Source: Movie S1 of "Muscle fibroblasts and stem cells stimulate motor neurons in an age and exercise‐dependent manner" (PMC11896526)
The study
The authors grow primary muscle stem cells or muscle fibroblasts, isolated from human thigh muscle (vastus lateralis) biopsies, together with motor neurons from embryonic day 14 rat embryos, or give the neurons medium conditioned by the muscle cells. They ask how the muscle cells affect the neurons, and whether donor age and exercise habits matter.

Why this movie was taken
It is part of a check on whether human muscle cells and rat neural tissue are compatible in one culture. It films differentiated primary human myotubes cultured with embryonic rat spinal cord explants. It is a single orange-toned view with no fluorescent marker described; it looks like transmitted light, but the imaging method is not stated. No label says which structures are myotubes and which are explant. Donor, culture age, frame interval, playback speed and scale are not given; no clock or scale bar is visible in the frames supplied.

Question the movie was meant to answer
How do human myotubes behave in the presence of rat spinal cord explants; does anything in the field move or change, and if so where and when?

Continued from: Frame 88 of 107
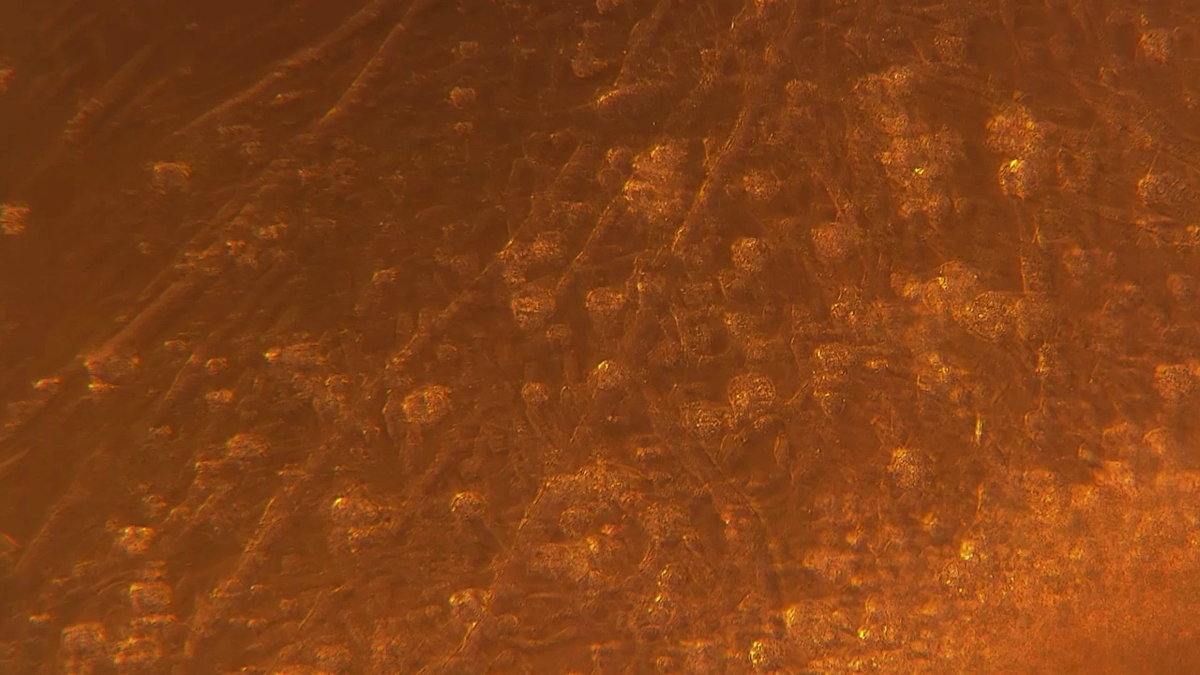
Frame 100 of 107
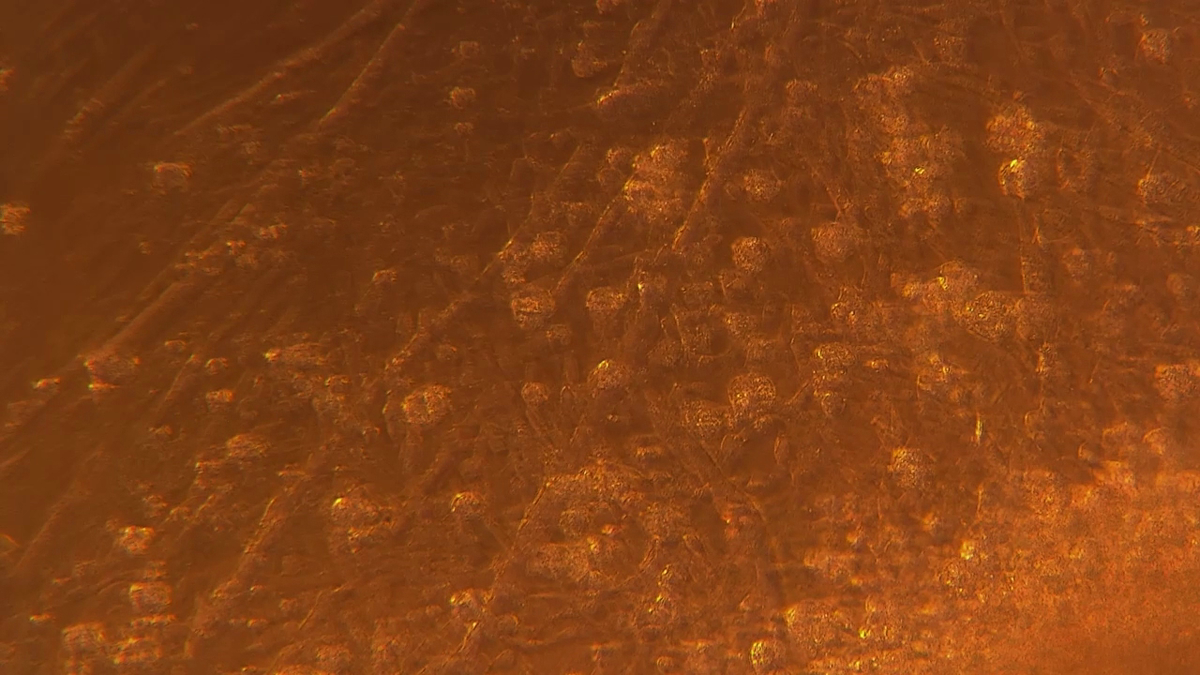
The central myotube contracts again, more weakly and soon after the last time, and relaxes within this interval. From about frame 91 the oblique fibre, its flanking bodies and then the bright-capped body are pulled once more toward the large granular clump. They peak around frame 93 at roughly half to two thirds of the earlier extent, and are almost home by frame 96. The tissue along the clump barely follows this time.

A smaller stroke so soon after a full one may reflect incomplete recovery, with less calcium released or fewer sarcomeres recruited, or a weaker input. Onsets about 11 frames apart, after a gap of about 52, make the activity look irregular and clustered, as a motor neuron burst might, though spontaneous depolarisation can also cluster.

Beside the presumed explant, the displaced process and bodies begin to slide back after frame 95, and the margin of the dense mass starts to follow. The long outer fibre does not relax; its lower end slips slightly farther along its axis. The outermost fibres stay still.

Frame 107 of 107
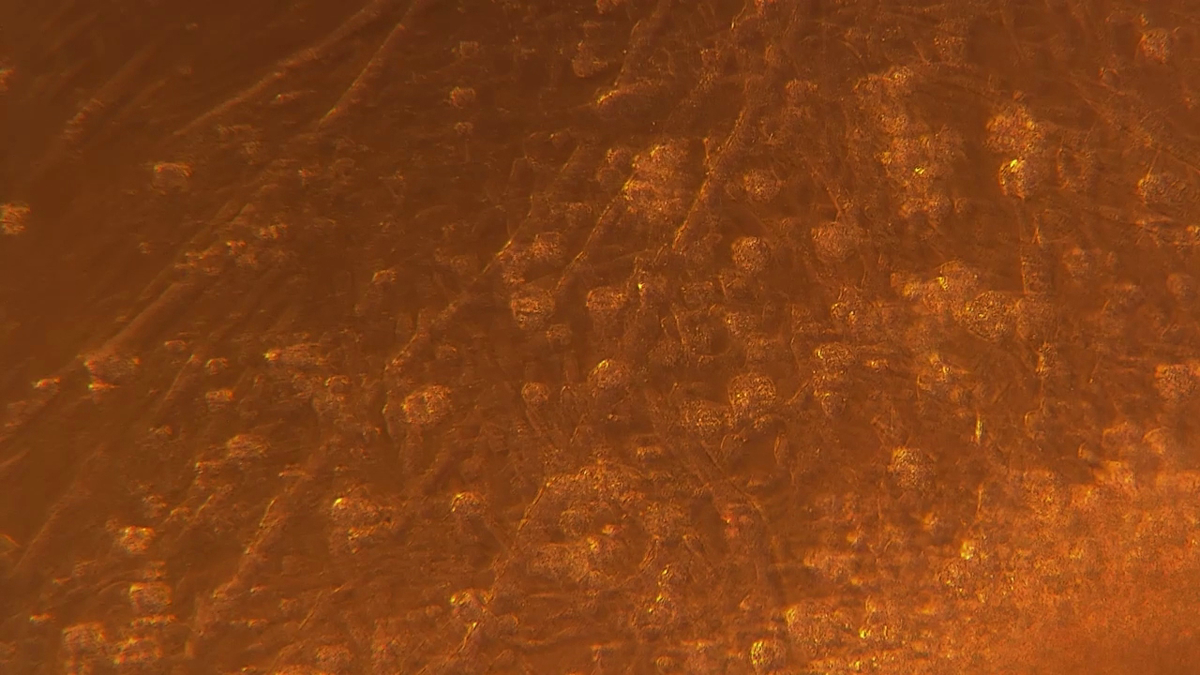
The central myotube rests to the end of the movie, but the muscle layer as a whole has not returned to rest. The oblique fibre and the bright-capped body are back near their starting positions. The tissue beside the presumed explant and the margin of the dense mass have recovered only partly. The long outer fibre stays displaced, its lower end as far along the axis as at any time, which fits lasting tension, slow shortening or slack that does not recoil.

Over the whole movie the central fibre made three full contractions, starting near frames 2, 28 and 80, and a weaker one near frame 91, each drawing its neighbours toward the large granular clump and then releasing them. The outer fibre and the explant-side tissue moved together on a different schedule, briefly at frames 11 to 15 and lastingly from about frame 73. The fibres remain extended beside the presumed explant, consistent with short-term compatibility. Motor neuron drive is plausible, since primary human myotubes without nerve usually do not contract (PMC6151842), but it is unproven here; blocking acetylcholine receptors or stimulating the explant would test it.

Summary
Differentiated human myotubes are fused, multinucleated muscle cells. In other work, a membrane spike, started by motor axons or by the myotube itself, releases calcium from the sarcoplasmic reticulum, and myosin then shortens the sarcomeres. Here, long, roughly parallel fibres, probably myotubes, lie among rounded cells beside a dense mass that is probably the spinal explant.

One oblique fibre in the centre contracted and relaxed four times. Three full contractions began near frames 2, 28 and 80, and a weaker one near frame 91. Each drew the fibre and neighbouring bodies along its axis toward a large granular clump, in the full contractions by up to about a fifth of a body's width, and they then returned. The first return was complete by frame 8, the second nearly so by frame 32. A second group, a long fibre on the far side of the centre and tissue just outside the explant, moved on its own schedule. It moved slightly at frames 11 to 15 and lastingly from about frame 73, and had not fully returned by the end. The whole layer rested from about frame 40 to 72. The most distant fibres stayed still throughout. Intervals can be given only in frames, because the frame rate is unknown.

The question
Yes, the muscle moves, and the movement is contraction-like: fast, along the fibre axis, reversible and repeated at the same site. The centre moves at frames 2 to 7, 28 to 32, 80 to 88 and 91 to 95. The outer fibre and explant side move at frames 11 to 15 and from 73 on. The explant margin shifts a little late in the movie, less with depth into the mass, so it is probably pulled by attached muscle. Video refreshes about every eight frames sharpen some steps, notably the returns at frames 8 and 32 and the onset at frame 80, but do not create the movement. The authors' caption calls the contractions synchronous. Neighbouring structures do move together, and the two distant sites start nearly in step, but the central fibre also fires separately. The fibres stay extended beside the presumed explant, which fits short-term compatibility. Primary human myotubes without nerve usually do not contract, and contractions in human-rat cocultures stop when acetylcholine receptors are blocked (PMC6151842, PMC7909653). Neural drive is therefore the likelier trigger, but this movie does not show it, and the paper's other two movies film the same condition, not a muscle-only control.

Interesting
First, two distant sites, the outer fibre and the tissue by the explant, twice began moving within a frame or two of each other, with little or no movement in the tissue between. A shared motor neuron burst would explain this; linkage through unseen matrix could too. I am fairly sure of the timing, unsure of the cause. Calcium imaging of both sites, with acetylcholine receptor block and explant stimulation, would separate them.

Second, the central fibre reached nearly the same extent in three contractions, and only about half to two thirds of it in a fourth that followed quickly. That suggests an all-or-none unit that had not fully recovered, or a weaker input. I am confident of the sizes, less of the reason. Paired stimulation at set intervals with calcium imaging would test recovery.

Third, the central fibre relaxed within several frames while the outer fibre stayed displaced for more than thirty. It may be held by repeated activation, by slow shortening or by slack that does not recoil. Confidence in the difference is high, in the mechanism low. Longer timed recordings, and relaxing the muscle with a myosin inhibitor, would show whether active force holds it.

